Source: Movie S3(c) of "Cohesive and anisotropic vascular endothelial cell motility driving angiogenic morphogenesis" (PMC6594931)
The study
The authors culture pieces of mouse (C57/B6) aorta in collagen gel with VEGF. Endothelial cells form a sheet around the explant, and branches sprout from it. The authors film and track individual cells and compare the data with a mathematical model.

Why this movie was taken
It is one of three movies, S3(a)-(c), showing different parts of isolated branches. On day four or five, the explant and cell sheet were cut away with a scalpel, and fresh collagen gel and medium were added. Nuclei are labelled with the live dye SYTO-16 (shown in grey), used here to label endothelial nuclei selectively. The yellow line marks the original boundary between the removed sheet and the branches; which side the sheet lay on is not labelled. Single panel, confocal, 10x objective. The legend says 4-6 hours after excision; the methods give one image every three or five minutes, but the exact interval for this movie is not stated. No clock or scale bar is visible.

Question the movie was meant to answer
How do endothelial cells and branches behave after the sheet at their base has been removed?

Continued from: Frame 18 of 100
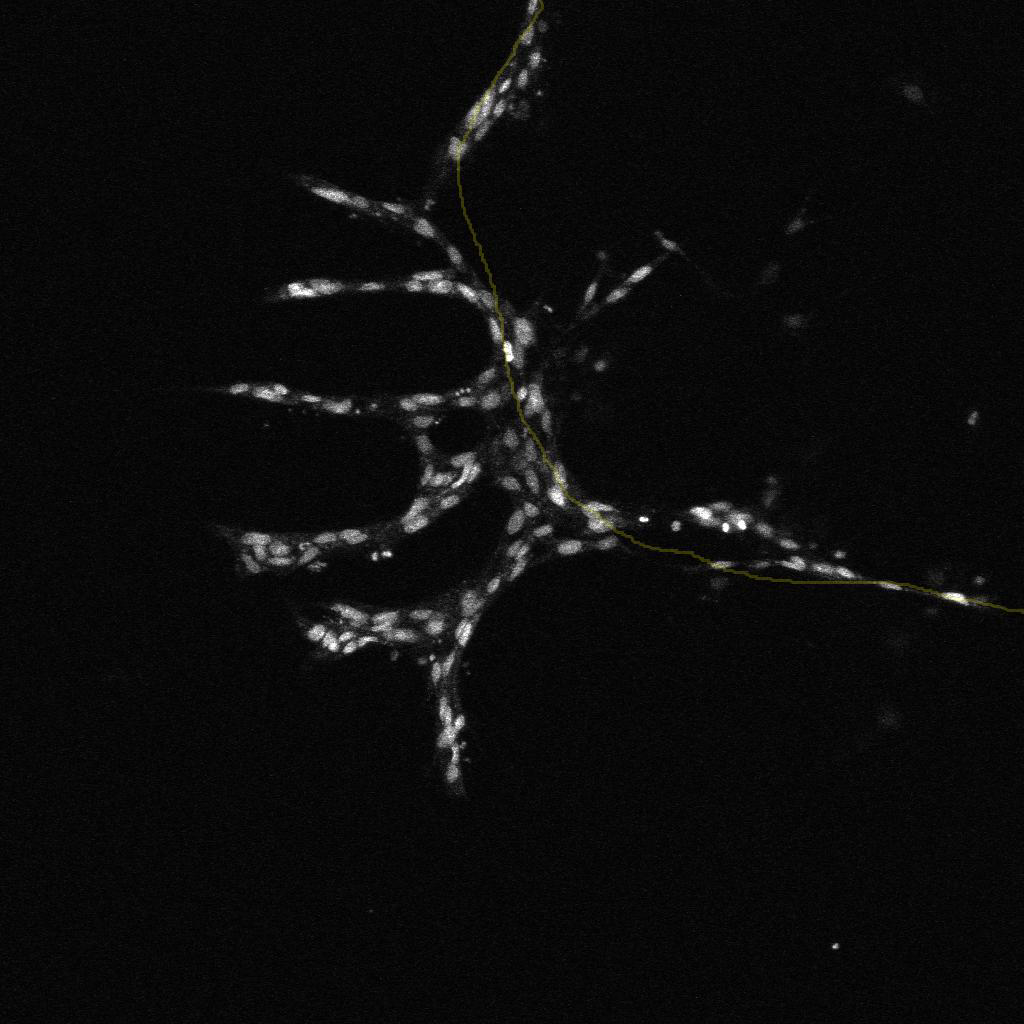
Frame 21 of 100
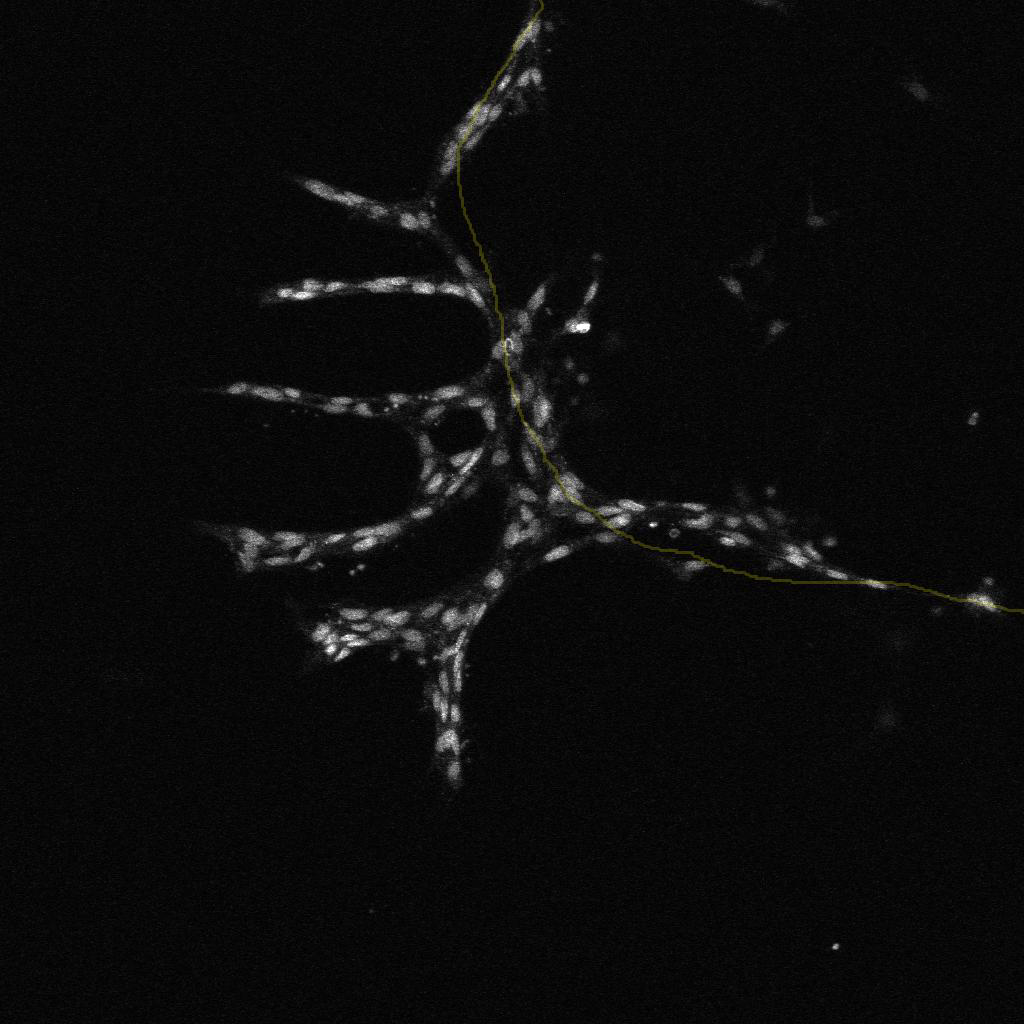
The sprout into the presumed cleared side collapses. Its leading pair first retreats toward the hub, and by the last frame an intensely bright, lobed body lies behind the side-path cell where the pair would have withdrawn. Loss of tip anchorage followed by death would fit, but mitotic rounding remains possible. The cell at the sprout's tip separates and probably continues alone into the gel, so any contact did not hold. Meanwhile, a hub cell elongates into the same side, probably beginning another sprout.

Elsewhere, cells redistribute to restore continuity. A nucleus in the thick arm's upper file moves steadily back toward the hub, closing the gap there. In the second upper branch, clustered nuclei spread outward into a more even file. Both directions of movement can therefore repair a cord.

The double bright hub body rounds up, becomes a ring and dims, favouring death over division. The paired bright bodies in the thick arm, which came from a single bar one frame before they separated, instead dim to ordinary nuclear brightness, which strongly favours division.

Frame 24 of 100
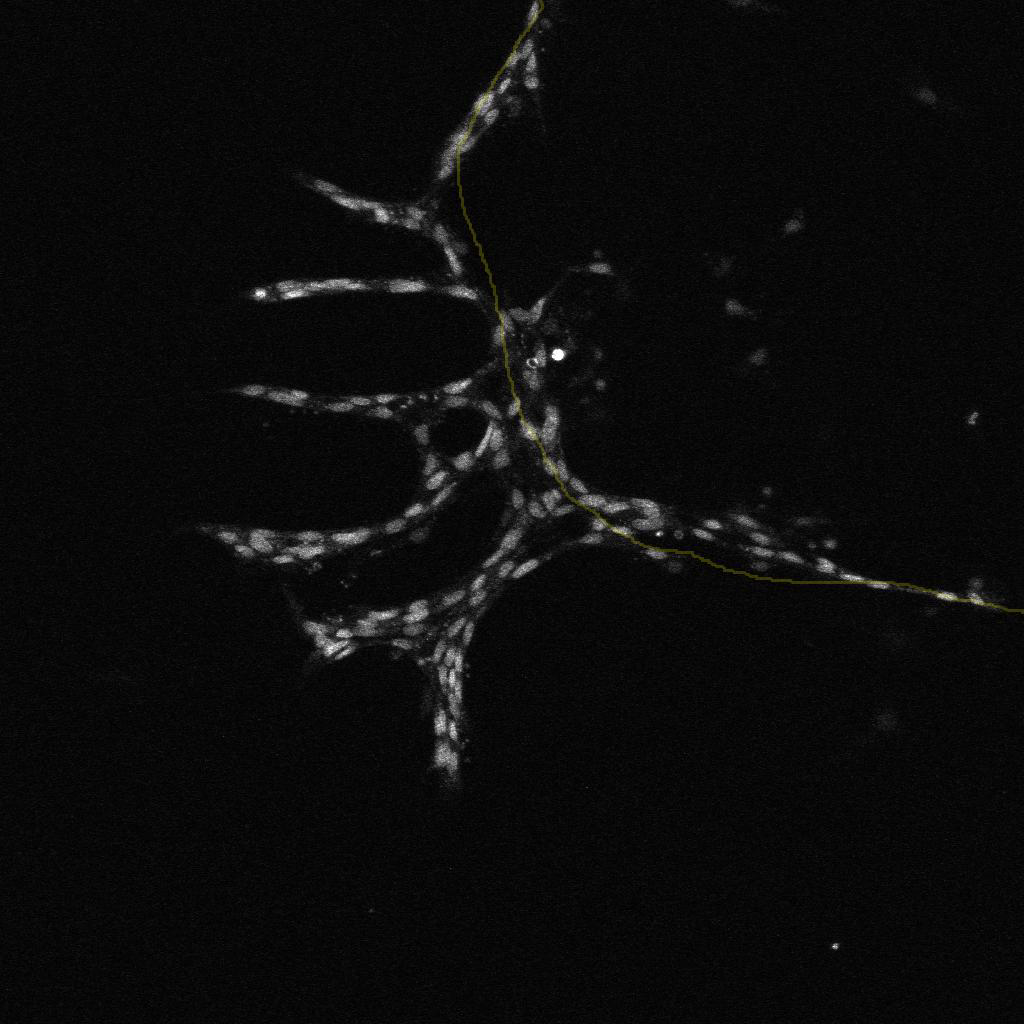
The hub is resupplying the lower branches. Several of its nuclei turn into slender shapes and move into the shared base, which regains a double file; one approaching from the thick arm's junction advances steadily. The leader of the lower branch beside the loop also moves outward, so tips can extend while the base is restocked from inside the network.

Above, the repaired bridge is restocked as well: its fork half had emptied, and nuclei now enter from the hub side and climb toward the fork. The second upper branch's leader goes outward, becoming brighter and compact, so it may be dying or dividing.

On the cleared side, the side-path cell moves outward, and a thin process joins it to the hub cell starting a sprout. That cell's nucleus then bends and draws back, so the link is probably under tension. The bright lobed body contracts into a smooth, round ball and drifts toward the hub without separating daughters, favouring pyknosis over mitosis. The ring-shaped remnant persists and leaves the hub edge, probably extruded.

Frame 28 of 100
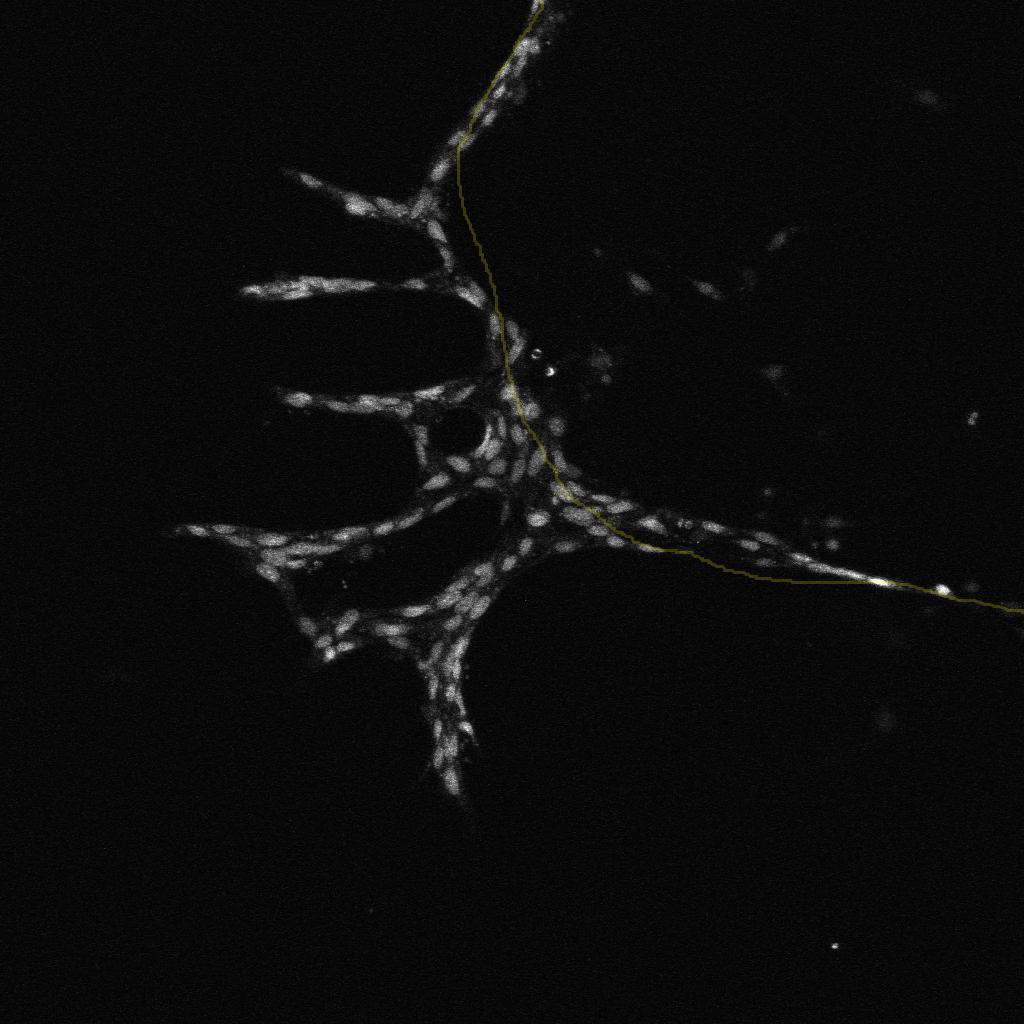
Two of the lower branches have joined, closing a large loop in the network. A thin process from the tip of one branch already pointed toward its neighbour; a nucleus then entered this link, and by now nuclei sit at both ends of a continuous thin bridge. This looks like anastomosis built by the branches' own cells after the sheet's removal, although nuclear dye shows neither the junctions nor a lumen. Above, the broken upper cord also rejoins the fork: nuclei move into the thin band that had regrown between them, so a second severed link is rebuilt.

Not every tip advances. The downward branch extends, but the leader of the branch above the small loop draws back and its file shortens. In the second upper branch, nuclei crowd outward while the base stays sparse; its bright leader returns to ordinary brightness, so my suspicion of death weakens.

On the presumed sheet side, the new sprout fails: its bent hub cell folds back into the hub as the thin process to the outward-moving cell disappears. Hub cells now fill the former waist. The pyknotic ball shrinks to a small, hollowed remnant, further supporting death.

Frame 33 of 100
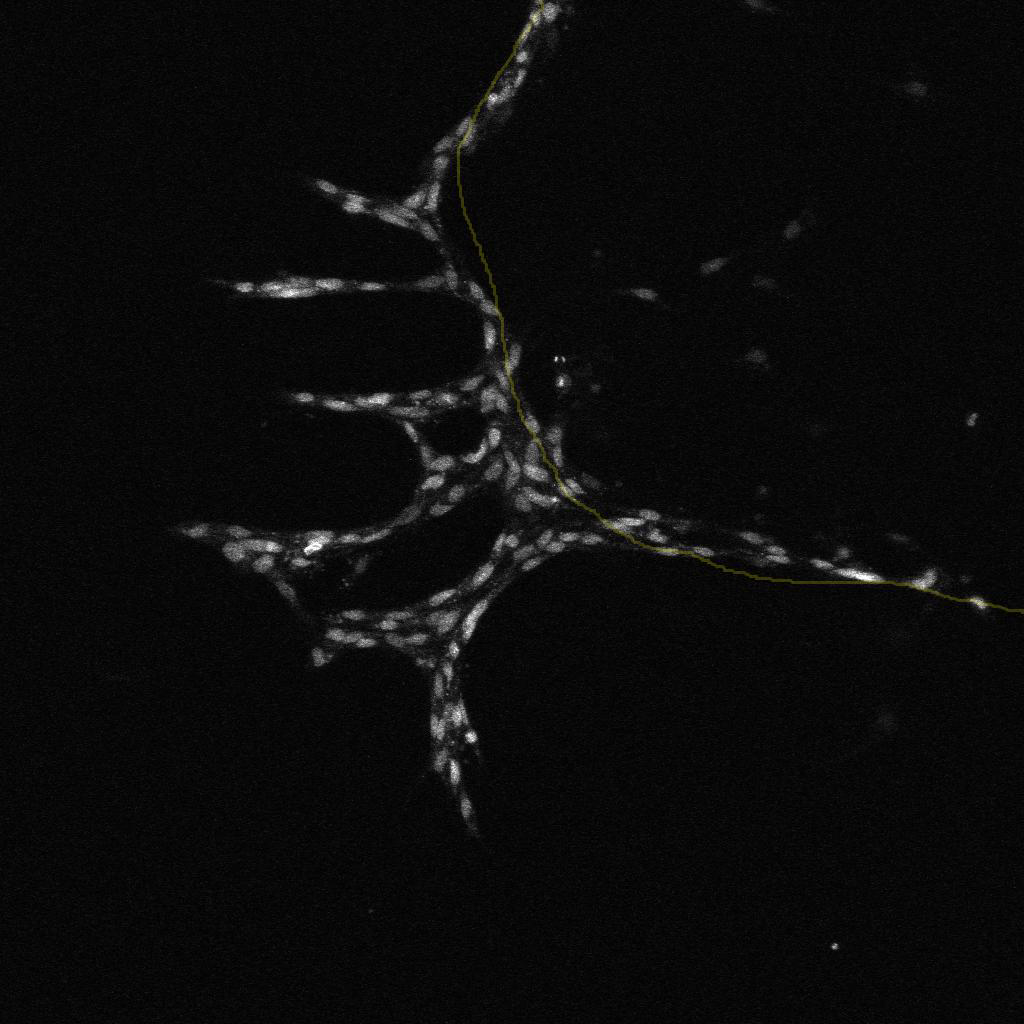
The new loop lets cells cross between branches. The nucleus at the lower end of the bridge moves steadily along it to the upper partner, leaving a thin, nucleus-free stretch behind. The link therefore conducts migration, though the loss of cells may weaken it.

In the upper cord, one nucleus condenses brightly and is replaced within a frame by two compact bodies, which separate along the cord and return towards ordinary brightness. This strongly suggests mitosis, so the isolated network can still make cells. By contrast, the bright, lobed body that appears abruptly in the upper lower branch remains unresolved between death and division.

Tips still behave independently: the downward branch advances in single file, while the first upper branch retracts. The thick arm's outer nuclei drift back towards the hub, and another cell arrives from beyond the field behind them, so movement there is inward. Cells leave the hub's former waist again, so the filling I noted was temporary; the lower branches now connect mainly through the arm's base.

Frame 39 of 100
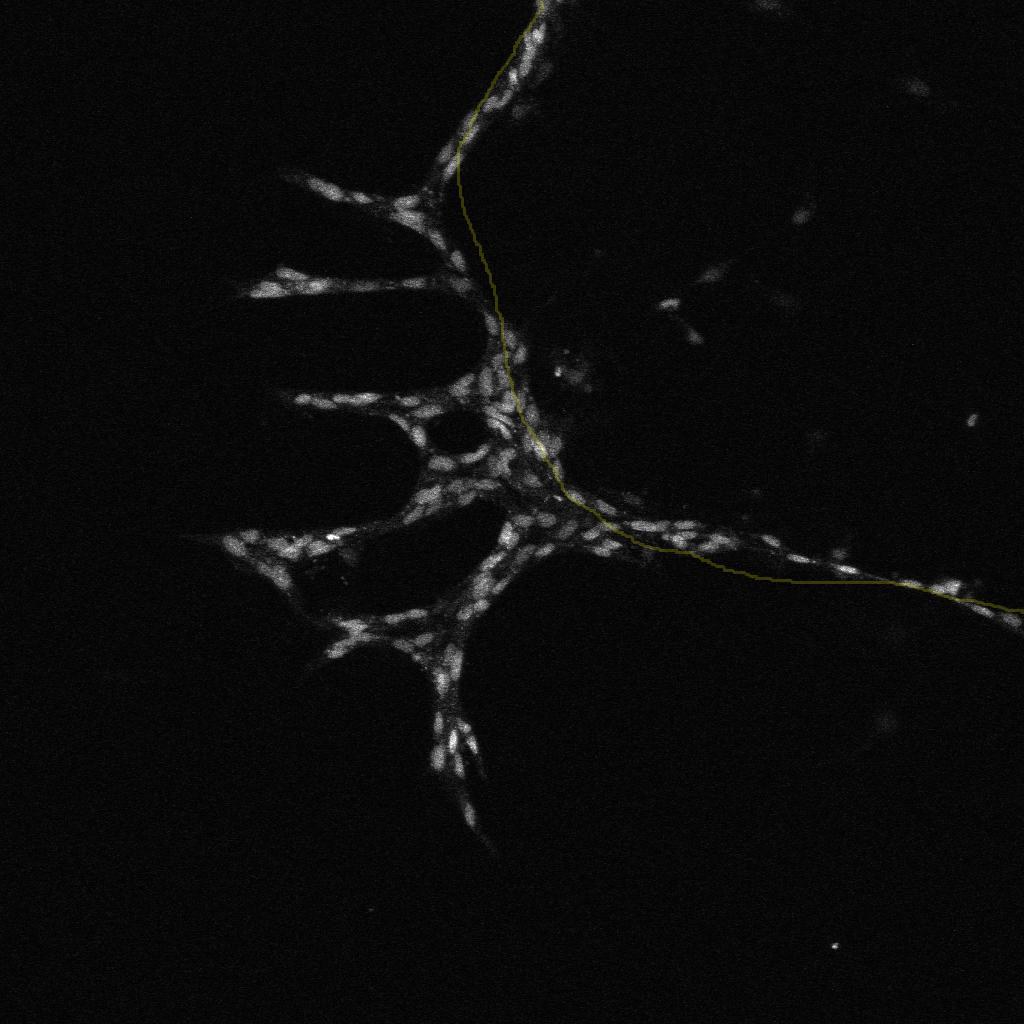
Cells are converging on the hub, partly reversing its earlier role as a source for outward branches. Thick-arm nuclei keep moving inward and pack its base, while those protruding into the presumed cleared side draw back against the hub edge. Moving nuclei also gather at the root of the upper lower branch, leaving a sparse stretch farther out. With no sheet behind them, these cells evidently still migrate toward the original base, though not persistently into the cleared gel.

The upper lower branch's leading nucleus withdraws and cells gather at the new bridge, which probably redirects them; the thin link persists. The second upper branch also shortens, but the first extends again, so its retraction was temporary. The downward leader holds its lead as a gap opens behind it, and a side tip begins to form.

The unresolved bright body rounds up, then shrinks without visible daughters, favouring death. In the gel, a faint irregular cell appears around the earlier remnants, perhaps a phagocyte clearing them.

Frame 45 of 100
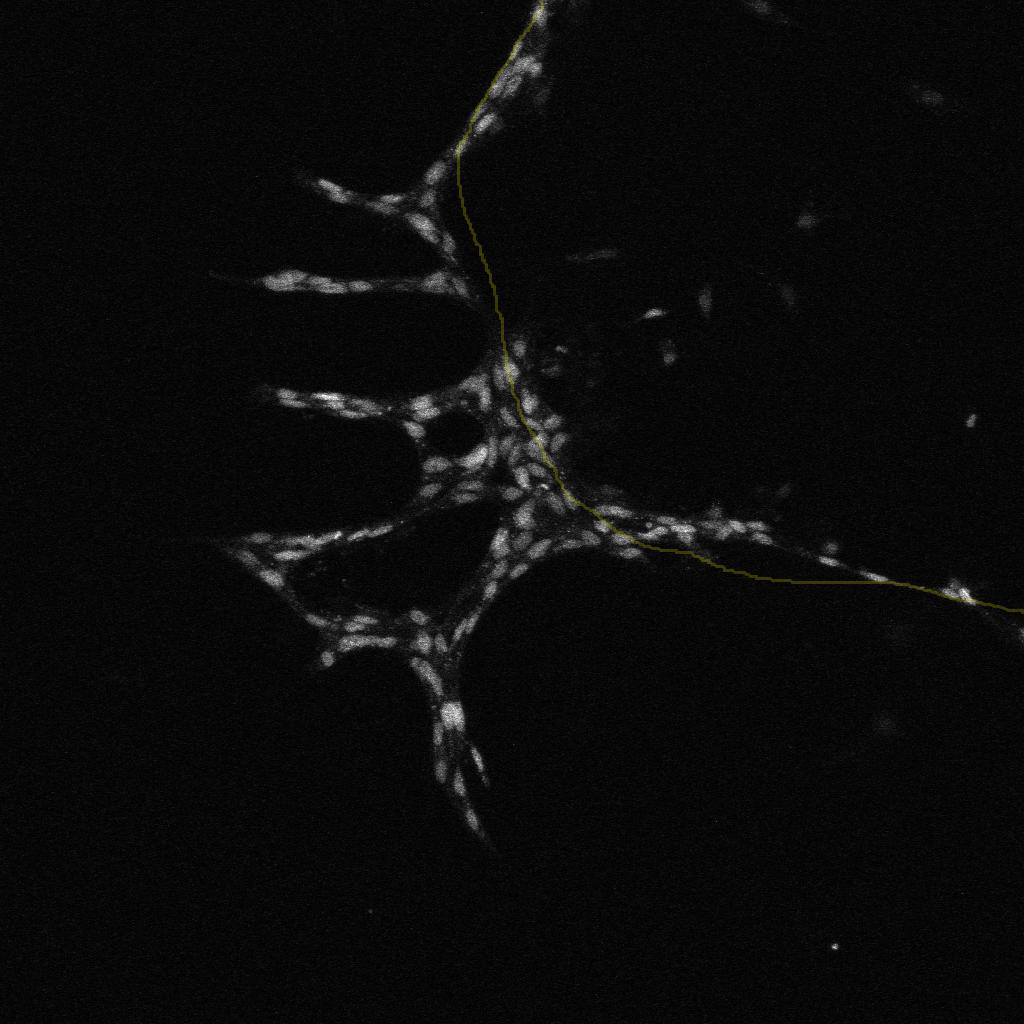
The new loop now carries cells in both directions. A nucleus from the upper partner stretches along the bridge and joins the lower partner, opposite to the earlier crossing. The bridge briefly empties behind it, then another nucleus enters from above. This relieves crowding at the upper partner's end, but its cord and root now hold fewer, slimmer nuclei, so the loop redistributes cells without keeping every segment full.

The branch beside the small loop instead lengthens with a double file, which probably means followers arrive as fast as its leaders move. The downward leader stalls while a follower closes the gap behind it, and the side tip grows.

The hub draws away from the upper branches, leaving a nucleus-free stretch where the repaired bridge was, so that repair did not last. In the thick arm, outer nuclei move outward again while inner ones stay packed near the hub, so the inward drift was temporary. The cleared-side remnants dim further, which fits clearance.

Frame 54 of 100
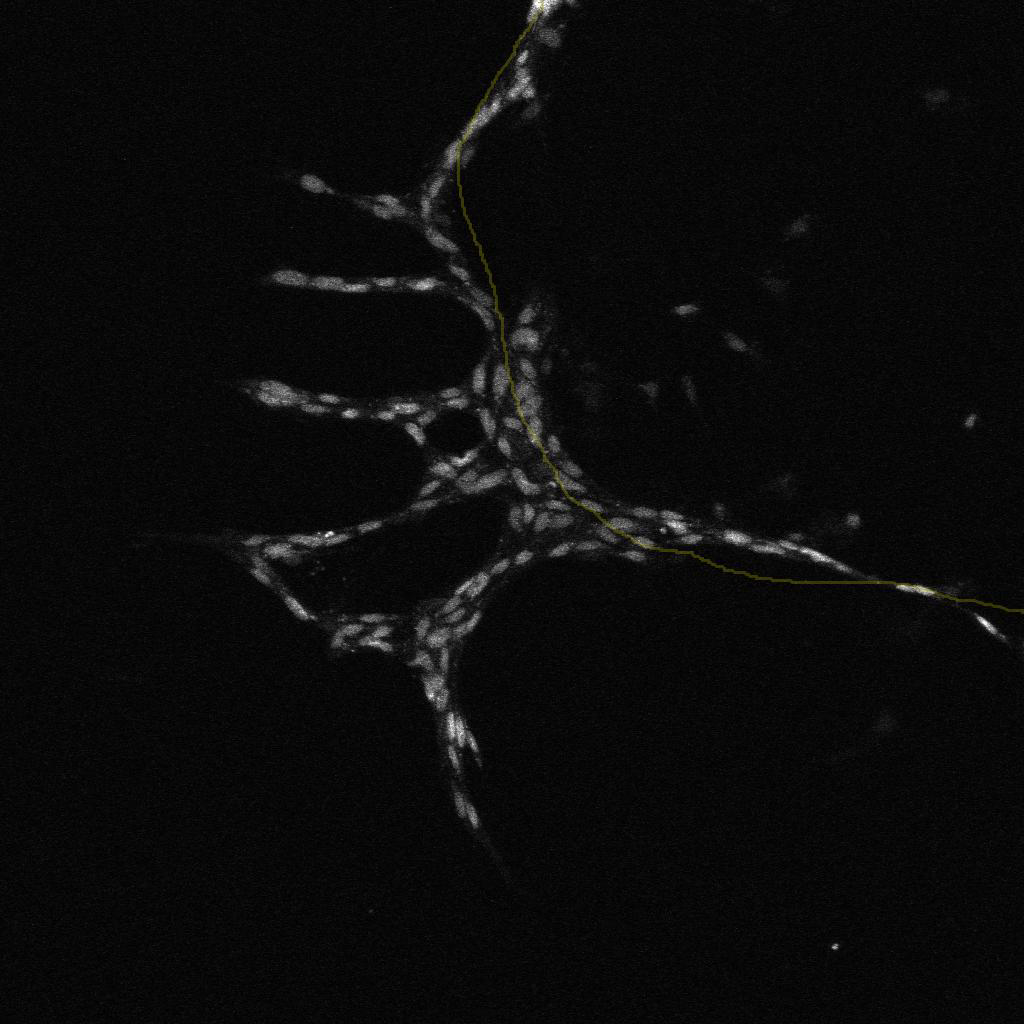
The upper link is being rebuilt mainly from the upper branches: nuclei file out of the fork toward the hub, while hub cells elongate and line up toward them along its cleared side. The link's loss was therefore reversible, though the last stretch still lacks nuclei.

Cells also leave the hub through the shared lower base and pack the junction with the downward branch, leaving a single file behind them. Crowding thus seems to move through the network as cells relocate. Slim nuclei in the thick arm advance outward and nearly close the gap to the cells beyond, so movement there is again away from the hub.

Tips keep probing. The lower loop's outer corner and the downward tip extend longer processes, although the downward leader's nucleus hardly advances; protrusion probably precedes cell-body movement. The side tip shortens, so its growth was temporary. The small-loop branch lengthens, whereas the first upper branch's leader pulls ahead on a thin strand, risking detachment.

